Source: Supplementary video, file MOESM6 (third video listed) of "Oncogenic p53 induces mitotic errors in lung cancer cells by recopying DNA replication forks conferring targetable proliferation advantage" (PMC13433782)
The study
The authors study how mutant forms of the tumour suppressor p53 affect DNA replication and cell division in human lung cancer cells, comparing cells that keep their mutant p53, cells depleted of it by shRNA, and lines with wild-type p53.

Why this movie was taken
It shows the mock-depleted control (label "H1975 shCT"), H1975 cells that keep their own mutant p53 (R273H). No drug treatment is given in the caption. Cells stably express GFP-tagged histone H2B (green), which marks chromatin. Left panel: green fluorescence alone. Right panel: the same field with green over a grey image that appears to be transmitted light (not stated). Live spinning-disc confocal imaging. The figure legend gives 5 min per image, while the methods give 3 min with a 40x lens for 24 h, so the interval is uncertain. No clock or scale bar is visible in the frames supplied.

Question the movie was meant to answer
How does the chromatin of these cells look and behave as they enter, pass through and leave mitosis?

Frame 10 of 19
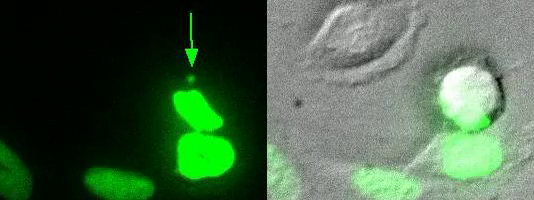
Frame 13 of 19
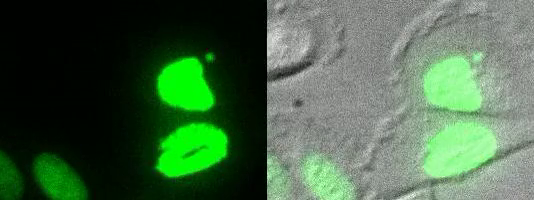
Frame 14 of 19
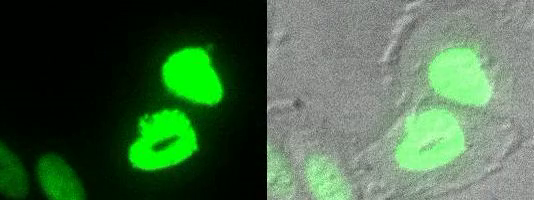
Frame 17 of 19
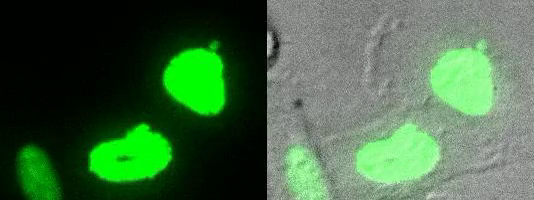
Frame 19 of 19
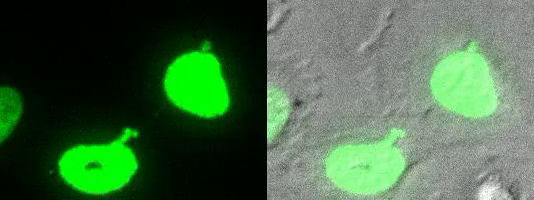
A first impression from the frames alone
Faint H2B-positive streak lines up with the stalk, then appears only as specks. Seen: at frame 18 a very faint curved line leaves the upper nucleus toward the knob of the lower nucleus; at frame 19 only isolated specks remain nearby. It appears once the nuclei are far enough apart for their haze to thin. Inference: it may be a thin interphase chromatin bridge persisting many frames after division, hidden earlier by glare, and possibly stretching, leaving focus or breaking. The signal is close to background, so breakage is not shown. A bridge lasting into G1 in a control cell would matter for the baseline in this study.

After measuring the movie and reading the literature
Faint, probably real thread between sister nuclei
In one dividing lung cancer cell, a faint line of tagged-histone light between the two new nuclei stands above image noise for three consecutive frames; it may be the last remnant of a chromatin thread from a faulty division, but no test was possible that separates this from histone at the cell-separation site.

No test that would identify this line as chromatin can be run on these files: there is one focal plane, a saturated display and no DNA, BAF or midbody marker. What follows rests on one sister pair.

After an abnormal division, two very bright H1975 daughter nuclei move apart, one with a small micronucleus, the other with a stalk. The first reader saw a faint streak between them at frame 18 and specks at frame 19. Both are there: contrast stretching shows a short curved line leaving the lower-left edge of the upper nucleus.

The movie is a crop of the vehicle-treated movie MOESM10, which gives later frames but not another cell. Against matched haze around bright nuclei, the gap holds a stronger line than any null peak in 3 of 9 frames (parent 31-33), with a spur in a fourth (35). The other five (28-30, 34, 36) are negative. The window was chosen after seeing the streak, earlier searches were uninformative, and the excess is only a few grey levels. The signal is probably real; end-to-end continuity is not shown.

A chromatin bridge or its remnant is the best guess, at about even odds. The line meets one nucleus, the other's stalk points roughly towards it, and the stalk survives as the sisters separate. The authors mark this division as faulty, and bridges occur in this line. Breakage is untested; loss of focus would look the same.

The main rival is histone without DNA at the cell-separation site. A dark transmitted-light mark lies on or near the streak in parent 31 and 32. It does not track the green line exactly: it is present in 29-30 without the line and weak in 33, when the line is strongest. H2B is reported at intercellular bridges without DNA, and these can last over two hours.

No clear thread was seen in 0 of 4 independent movies, which were sampled rather than scanned. The paper reports chromatin bridges as an error class in cells keeping mutant p53, so a bridge here agrees with its claim. Its Fig. 7A appears to use this cell but stops at 1:50, before the streak. Those stamps imply about 10 min per image if matched to frame 12.

Bridges that persist into interphase, stretch, break and leave stubs are established (also 29, 30). What remains new is at most one faint example. Observation confirmed; bridge reading plausible but undecided.

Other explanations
1. Non-chromatin H2B-GFP at the intercellular bridge or midbody, about 20%. For: H2B localises to intercellular bridges independently of DNA, and half of control HeLa cells were not severed until 130 min after furrowing; a dark transmitted-light mark lies on or near the streak in parent 31 and 32. Against: the line joins the nuclear edge in frame 18 and a spur is seen at the nucleus in parent 35; the stalk points the same way. It can coexist with a bridge. Not tested with a marker.
2. Cell border, fold or cytoplasmic GFP in very bright cells, about 18%. For: the same mark; strong haze. Against: the left panel is fluorescence only; the mark is present in parent 29-30 without a green line and weak in parent 33 when the green line is strongest. Other folds were not tested one by one.
3. Video compression or chance ripple, about 12%. For: a few grey levels, compression blocks, window chosen after the fact, parent not independent. Against: three consecutive frames exceed every matched peak with similar orientation.
4. Change of focus rather than breakage as the reason it vanishes: not excluded; one plane only.

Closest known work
Nearest: PMC7347108 (opened): bridges persist a median of about 10 h after mitosis, stretch as cells migrate, break and leave stubs. Same: thread, separating sisters, possible stub. Differs: induced bridges, GFP-BAF, many cells, far better resolved. What is left as new: only a single faint possible example in an H1975 cell with mutant p53 in vehicle; no new mechanism.
PMC8505897 (opened): bridges may break in mitosis or stay to interphase; 9.79% of G1 cells had BAF bridges; BAF is preferred because its signal is not compromised by stretching.
PMC2851613 (opened): HeLa H2B-GFP with hydroxyurea; nuclear buds and micronuclei from bridges.
PMC6912571 (opened): H2B at the intercellular bridge without DNA, the main rival.
PMC12589595 (abstract only): contact mutant p53 raises micronuclei.

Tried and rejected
An unrestricted line search did not rank the streak among its top peaks at parent 31; arrows, stalks and dim block edges dominated. A first gap search picked stalk edges, so its gap maxima, including those in frames 31-36, are not used as evidence. The third, restricted search is the one reported; it followed two that were uninformative and used windows placed by eye. A Hessian ridge map showed the frame 18 line. Frames 15-17 were not above null; brighter haze means this does not show the thread was absent. Sister pairs in MOESM11 and MOESM14 were stretched and judged by eye: no clear thread, but the nuclei differ in brightness.

